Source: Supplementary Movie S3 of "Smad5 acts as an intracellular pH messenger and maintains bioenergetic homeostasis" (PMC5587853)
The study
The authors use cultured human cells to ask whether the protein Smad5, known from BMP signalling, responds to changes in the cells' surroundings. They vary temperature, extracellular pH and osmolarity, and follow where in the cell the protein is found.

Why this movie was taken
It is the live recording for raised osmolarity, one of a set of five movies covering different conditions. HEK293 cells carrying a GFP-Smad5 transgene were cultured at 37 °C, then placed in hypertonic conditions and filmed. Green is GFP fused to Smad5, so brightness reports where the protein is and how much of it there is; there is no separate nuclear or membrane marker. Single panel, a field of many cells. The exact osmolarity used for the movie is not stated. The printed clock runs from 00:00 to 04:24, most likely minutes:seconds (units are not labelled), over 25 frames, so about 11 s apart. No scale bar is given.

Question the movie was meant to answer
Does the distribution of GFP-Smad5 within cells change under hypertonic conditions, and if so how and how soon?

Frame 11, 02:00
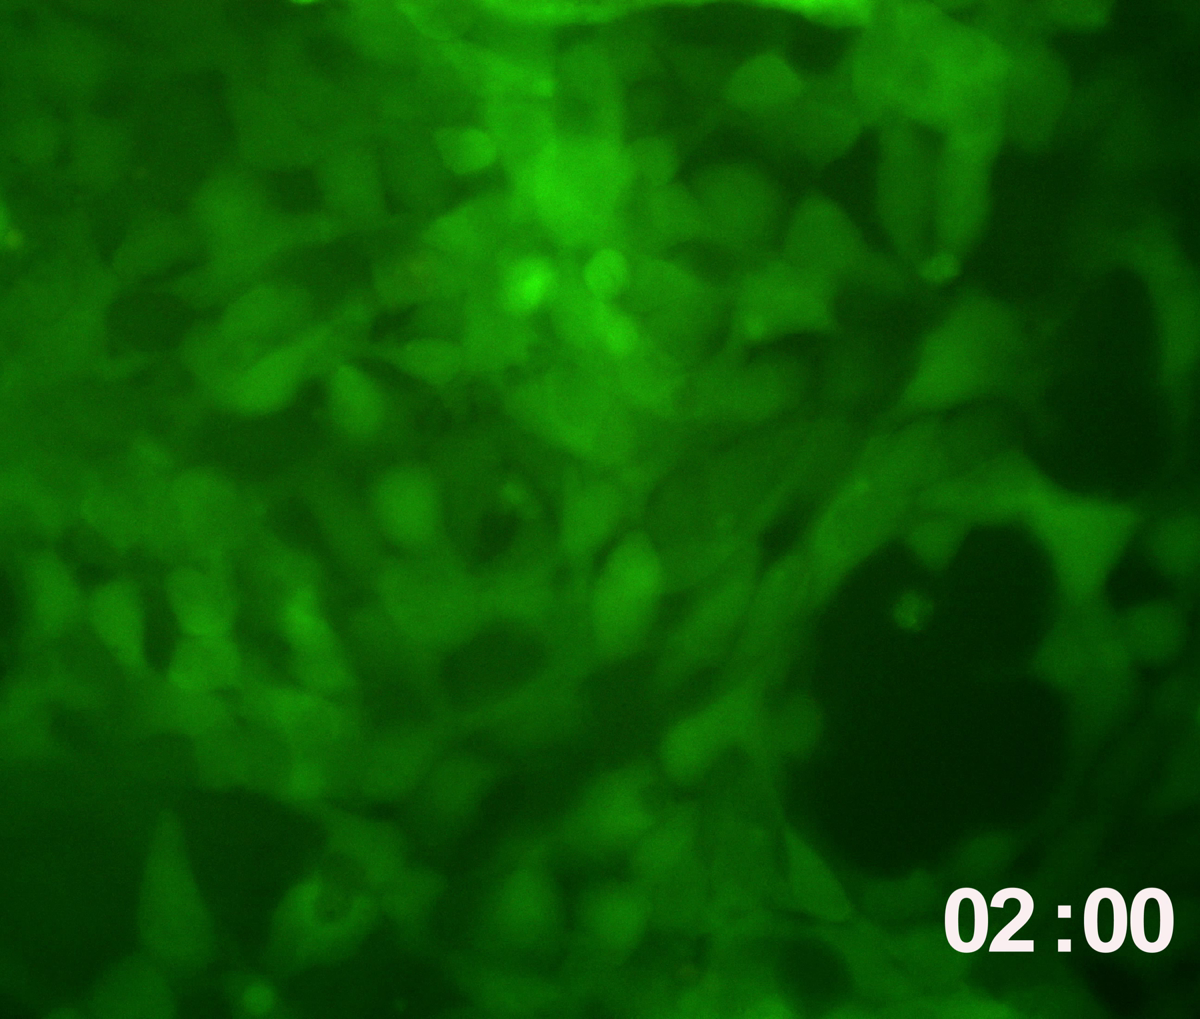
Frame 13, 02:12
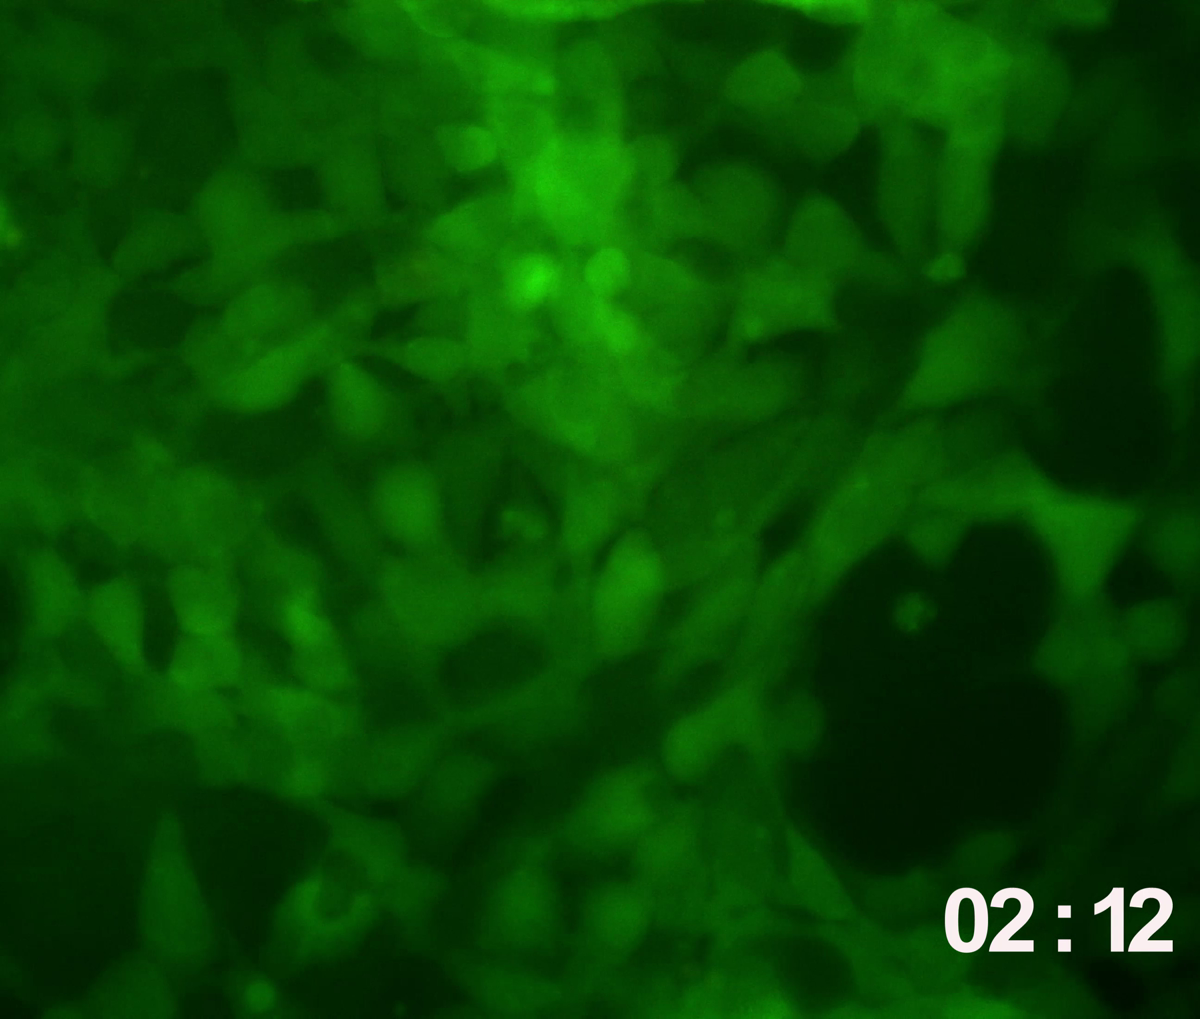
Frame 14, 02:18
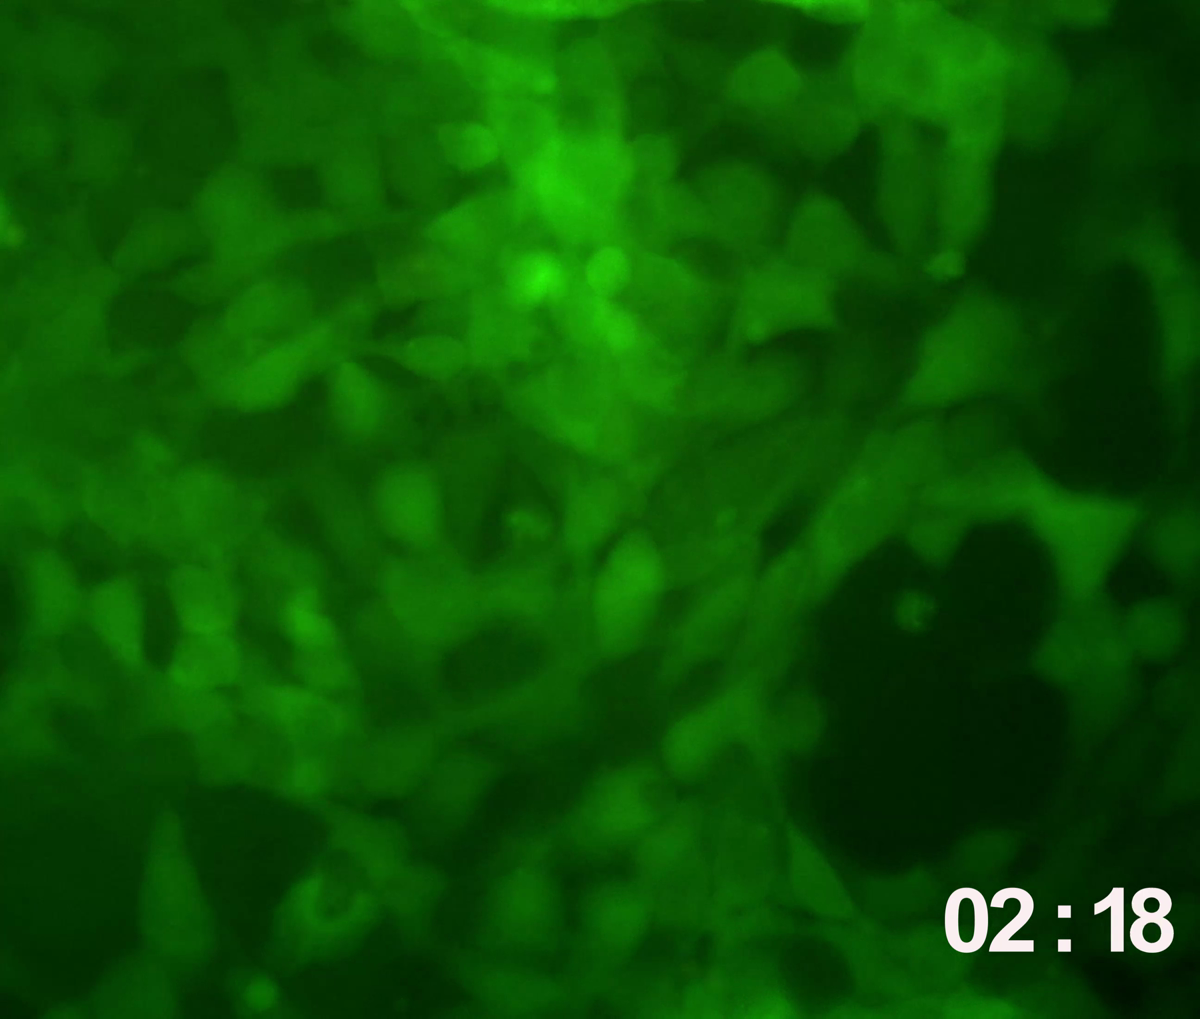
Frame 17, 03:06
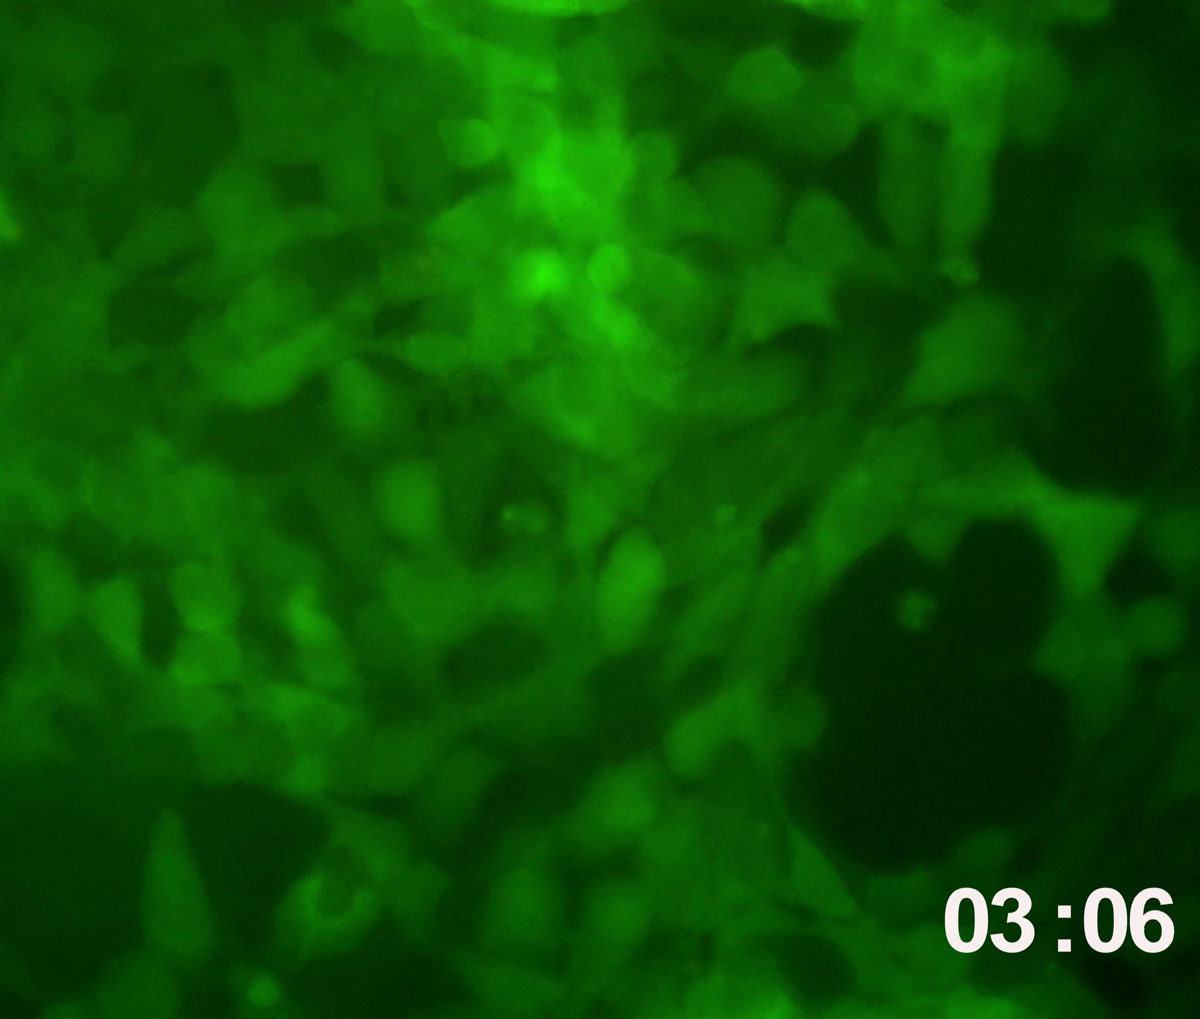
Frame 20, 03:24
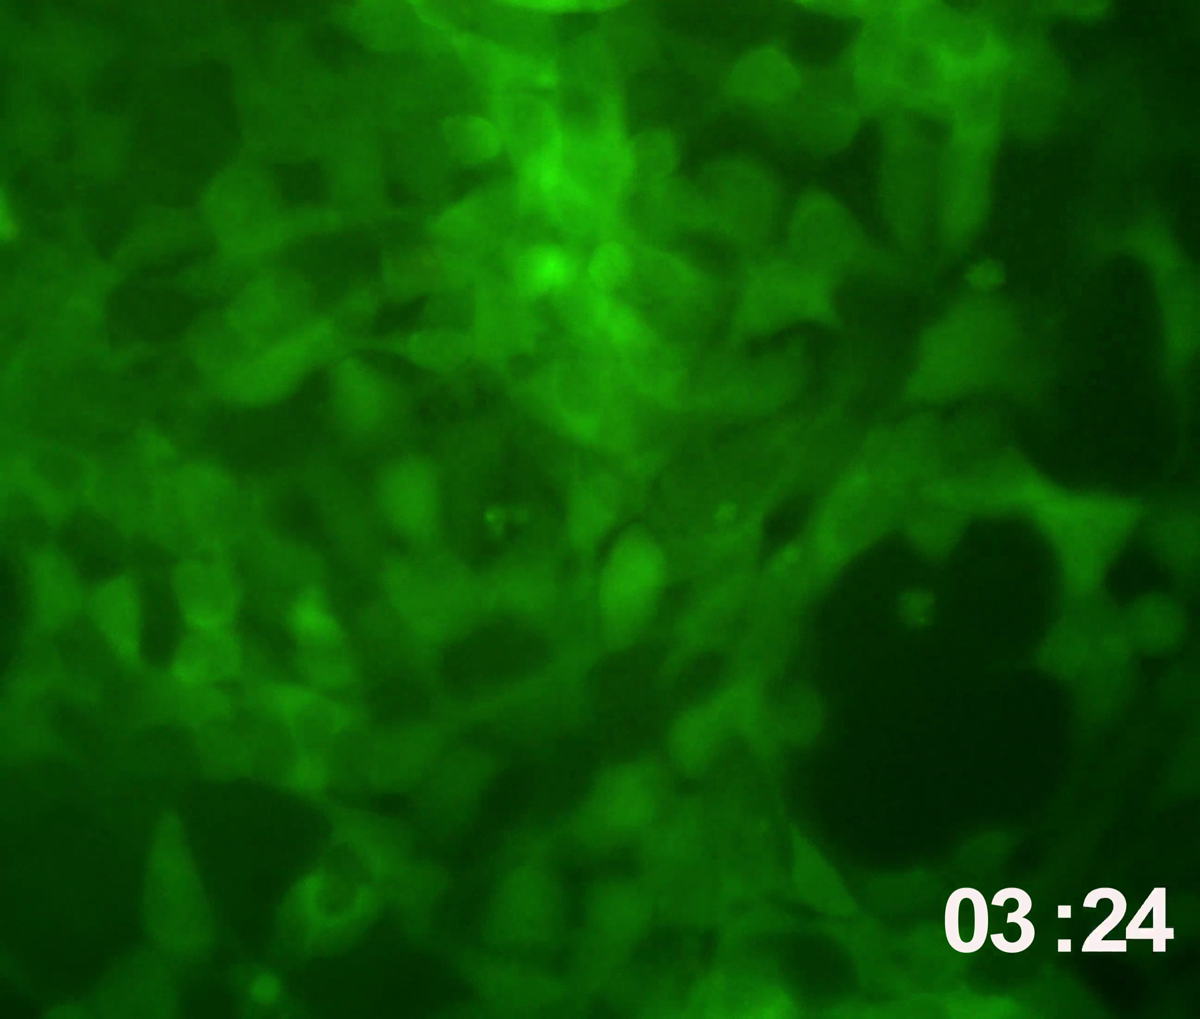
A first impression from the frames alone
GFP-Smad5 changes from filling rounded interiors to outlining them, with no reversal. Seen: rounded areas that began level with or brighter than their surroundings become pale discs with brighter rims. The first are clear near frame 11 and many are visible by frames 23-25. Inference: net exit of GFP-Smad5 from nuclei under hypertonic stress, with no BMP ligand mentioned as added. Falling additive haze alone would push contrast away from 1, so interiors that began brighter should have looked brighter still. Their loss of contrast runs against that bias. Haze loss could still exaggerate interiors already below 1. Focus drift remains an alternative.

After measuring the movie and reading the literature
Smad5 leaves some nuclei in salty medium
In 10 of 12 hand-picked cell interiors, glowing Smad5 protein fades from the nucleus relative to the surrounding cell body after the medium is made more concentrated, which is what the source paper reports and plots.

The question is whether the rings that appear in hypertonic medium are nuclei losing Smad5.

What speaks against it comes first. A blind test, picking discs at mid-movie and comparing the two ends, found no net change across the field: 49 of 104 bright discs fell. The test catches nuclear filling in the acid and hypotonic movies, but misses the plainly visible rings of the alkaline one, because it accepts any bright blob. Its null is therefore weak, yet it means I cannot say what share of all cells responds. Focus is also uneven, with some edges blurring and others sharpening.

In individual cells the change is clear. After drift correction, I compared hand-picked interiors with the brighter half of their rims using raw differences, which uniform haze cannot alter. Ten of 12 fell, six beyond the range of random positions. The median went from -0.08 to -0.40 image SD without sustained reversal. Two interiors hardly changed, and two that began brighter only levelled with their rims. These were chosen partly because rings were visible late. The montage shows oval pale discs appearing inside fixed outlines.

The companion movies point the same way. On the hand measure, 6 of 7 nuclei fell in cold and 8 of 8 in alkaline medium, while 7 of 8 rose in hypotonic medium, some barely. Blind picks rose in 67 of 71 in acid. Focus drift should not follow the chemistry.

The interpretation, net exit under hypertonic stress, is supported mainly because the paper has better data for it. Its caption and text state it. Fig 1E plots it and Fig 1F shows it by fractionation; Figs S3F, S5D and S6J show it in images. Fig 2I shows that charge mutants do not change with NaCl, which argues against pure optics or shrinkage. A later study uses the same ratio as a pH reporter, and a review repeats the osmotic result. Nothing new remains beyond unequal responses between cells, which optics could explain.

Seen: interiors dim relative to rims. Inferred: that they are nuclei. Untested here: faster export or slower import, pH as trigger, and independence from BMP. Among figures viewed, leptomycin B, LDN and free-GFP controls are for cold only.

The printed clock behaves like a seconds:frames playback code, so real intervals are unknown and rates should not be read from it (inference).

Verdict: real in the counted cells, correctly interpreted, already reported.

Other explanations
1. Focus drift or changing cell height, about 8% as main cause and a contributor in some cells. For: teardrop edge widens 19.8 to 28.7 px, left hole wall 13.3 to 17.4, cone edge 13.1 to 18.2; another bright cell sharpens 26.1 to 19.2; one hole edge is unchanged. The null blind test also allows a merely local change. Against: opposite changes in S4 and S5, and the paper's confocal images and mutants.
2. Loss of additive haze, about 1% as main cause. For: background halves. Against: raw disc-rim differences are unaffected by a uniform offset, yet fall in 10 of 12.
3. Shrinkage or crowding altering rim thickness, about 1% as sole cause. For: widefield brightness includes thickness. Against: mutants do not change under NaCl (Fig 2I). Free GFP stays filled only in the cold series, which is not a hypertonic control.
4. Bleaching or display scaling, under 1%: would not reverse disc-rim order.

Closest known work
PMC5587853 (source; opened): the same result, quantified, with endogenous protein and a proposed mechanism; nothing is left as new except unexplained cell-to-cell difference.
PMC12494554 (opened, selected passages): eGFP-Smad5 nuclear/cytoplasmic ratio as a cytosolic pH reporter, insensitive to LDN and SB431542; in the passages read the stimulus is pH, not osmolarity.
PMC11585160 (review; opened, selected passages): restates that raised osmotic pressure raises pH and sends Smad5 to the cytoplasm.
PMC2737149 (search abstract only): NFAT5 goes into the nucleus in hypertonicity, another protein and the opposite direction.

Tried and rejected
Skewness of a whole-image disc filter: failed to show the obvious change in the alkaline movie. Automatic discs picked at either end: selection effects of opposite sign. Automatic discs picked mid-movie: null in S3 and S2, slightly opposite for bright discs in S1, strongly positive for filling in S4 and S5; it picks any bright blob, including whole cells, so it detects filling but misses visible rings. Global sharpness: flat and affected by compression, so edge widths were used. Reading the clock as minutes:seconds: rejected.

